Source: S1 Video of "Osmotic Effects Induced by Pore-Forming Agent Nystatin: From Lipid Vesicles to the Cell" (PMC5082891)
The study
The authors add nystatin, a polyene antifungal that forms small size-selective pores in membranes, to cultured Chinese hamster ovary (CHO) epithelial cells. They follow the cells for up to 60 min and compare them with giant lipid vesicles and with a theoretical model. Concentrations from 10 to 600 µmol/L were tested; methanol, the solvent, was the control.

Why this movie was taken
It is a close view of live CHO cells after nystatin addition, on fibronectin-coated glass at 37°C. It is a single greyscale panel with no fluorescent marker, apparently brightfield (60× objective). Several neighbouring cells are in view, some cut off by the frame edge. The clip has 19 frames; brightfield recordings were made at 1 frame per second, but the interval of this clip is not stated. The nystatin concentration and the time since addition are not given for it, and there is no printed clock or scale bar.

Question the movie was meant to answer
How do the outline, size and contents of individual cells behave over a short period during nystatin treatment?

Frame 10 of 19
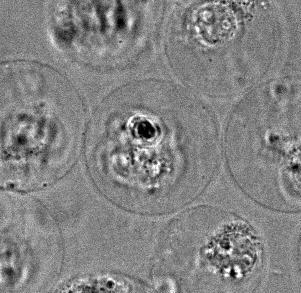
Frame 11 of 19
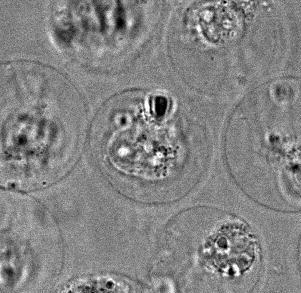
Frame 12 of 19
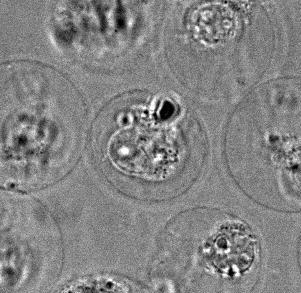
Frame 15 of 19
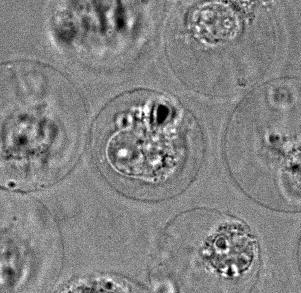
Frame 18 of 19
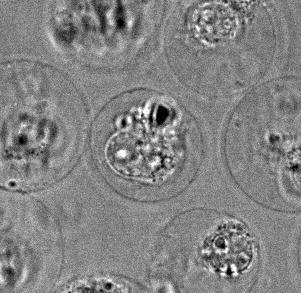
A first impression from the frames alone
Membrane stays smooth although the cell's apparent surface falls by about 30%. Seen: the outline is thin and nearly circular before and after the drop, with no lasting ruffles, blebs or large shed vesicles. Established: a smaller sphere needs less surface and lipid bilayers compress very little. Inference: the excess membrane must be folded below resolution, drawn into tubules, internalised or shed, apparently within a frame or two. A sphere that has lost pressure could also flatten or change height.

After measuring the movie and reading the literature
Burst swollen cell shrinks yet looks smooth
One drug-swollen hamster cell burst and its visible outline shrank by 30% in area within a few frames yet stayed smooth where it could be seen; where the extra membrane went, or whether the cell only changed height, was not tested.

What happens to a cell's membrane when a nystatin-swollen cell bursts and reseals? First, what could not be tested: there is no membrane dye and no z-data in these files, so neither the fate of the membrane nor the cell's height after rupture is known.

What is seen, in one of one measurable resealing cell, is a 30% loss of projected area. The outline encloses about 14,170 px2 for ten frames, 10,818 in frame 11 and 9,910-9,975 from frame 13 on; a second tracker gives the same loss. The left neighbour keeps its size, so this is not zoom or drift. No large ruffles or lasting debris appear on the visible 82% of the rim.

Several measurements qualify 'smooth'. One tracker gives slightly lower roughness afterwards, the other slightly higher (0.31 to 0.42 px). The outline becomes more elliptical. Texture outside rises briefly in frame 11. A dark body hides 18% of the rim. In a synthetic test coarse ruffles would be caught, but fine ones would not safely be. In the second movie, one fast-rupturing cell loses 44% of its area, but its outline is broken and double. So area loss repeats in one of one, and smoothness in none of one.

The event is in the source paper: Fig 2 shows this cell at 3110-3114 s, and the text says that the membrane reseals at a smaller radius. What I did not find there is the size of the drop or where the membrane goes. Yet the model's constants allow about 3.4% elastic strain and its Fig 8a only about 5% volume loss, against 41% here if the cell is spherical.

The best explanation is partial bursting, with membrane folded, drawn into tubules or shed too finely to see. The nearest paper I opened shows this with labelled membrane in charged lipid vesicles, and the same group later described resealing ruptures in hypotonic CHO cells. Adherent cells can also store membrane passively after stretch. The main rival is a change in height. By hand calculation, an upright ellipsoid 1.6 times taller than wide would conserve surface and lose only about 5% of volume, as the model predicts. That shape is unlikely in a depressurised settled cell, but it is not excluded.

What is left as new is small: one measured live-cell case, and a mismatch with the published model that depends on the cell being spherical. A confocal z-stack with a membrane dye through one burst would decide it.

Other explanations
1. Shape or height change with surface conserved, or an optical-section effect: 25%. For: the outline is more elliptical and the contents come into different focus. By hand calculation, an upright ellipsoid with the new radius and the old surface would be about 1.6 times taller than wide and would lose only about 5% of volume, which happens to match Fig 8a. Against: a depressurised settled cell should widen rather than stand up; Fig 6 side views show near-spherical cells, though at 300 umol/L and not after rupture. Not tested, because there is no z-data.
2. Membrane torn or missing in the hidden upper-right sector: 12%. For: 18% of the rim is unreadable. Against: area is steady from frame 13 to 19.
3. Pure elastic recoil: under 2%.
4. Zoom, drift or whole-field focus jump: about 1%; the left neighbour is unchanged.
Storage and shedding, both inside the best explanation, cannot be told apart here.

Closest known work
Nearest: PMC8188222 (opened). Same: partial bursting to a smaller closed vesicle, membrane around the pore turning into tubules below optical resolution. Differs: charged lipid vesicles, mainly electric pulses, fluorescent membrane, so the tubules were seen. Left as new: one measured live-cell event with a smooth visible rim and no account of the membrane.
PMC7750460 (opened): same group, CHO cells in hypotonic media, slow ruptures with complete or partial resealing and lasting volume decrease, and the 3%/5% limit. Differs: no nystatin; fate of membrane not found in the passages read.
PMC4490354 (opened): cells store about 15% of projected area as reservoirs almost at once after stretch release. Differs: no rupture.
PMC10859933 (opened): deflated lipid vesicles fold excess area into inward buds over tens of seconds, after visible undulation.
PMC3705284 (opened): melittin shrinkage of liposomes with surface particles.
PMC4197780 (opened): swell-burst cycles of lipid vesicles.

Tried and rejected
Whole-circle fits failed after rupture; a path tracker was used instead. The first script printed nothing. Circle fits to the right and lower-right cells hit search limits, so the lower-right contraction at frame 6 (seen) is not counted. Rim contrast as evidence of folding: rejected, opposite sign in S2. 'Smoother after': rejected, the two trackers disagree. Inside-gap texture: rejected, the ring does not sample the same place before and after. Roughness is a weak detector: S2 reads only 0.88 px although its outline is visibly broken and double, and fine ruffles read low in the synthetic test.

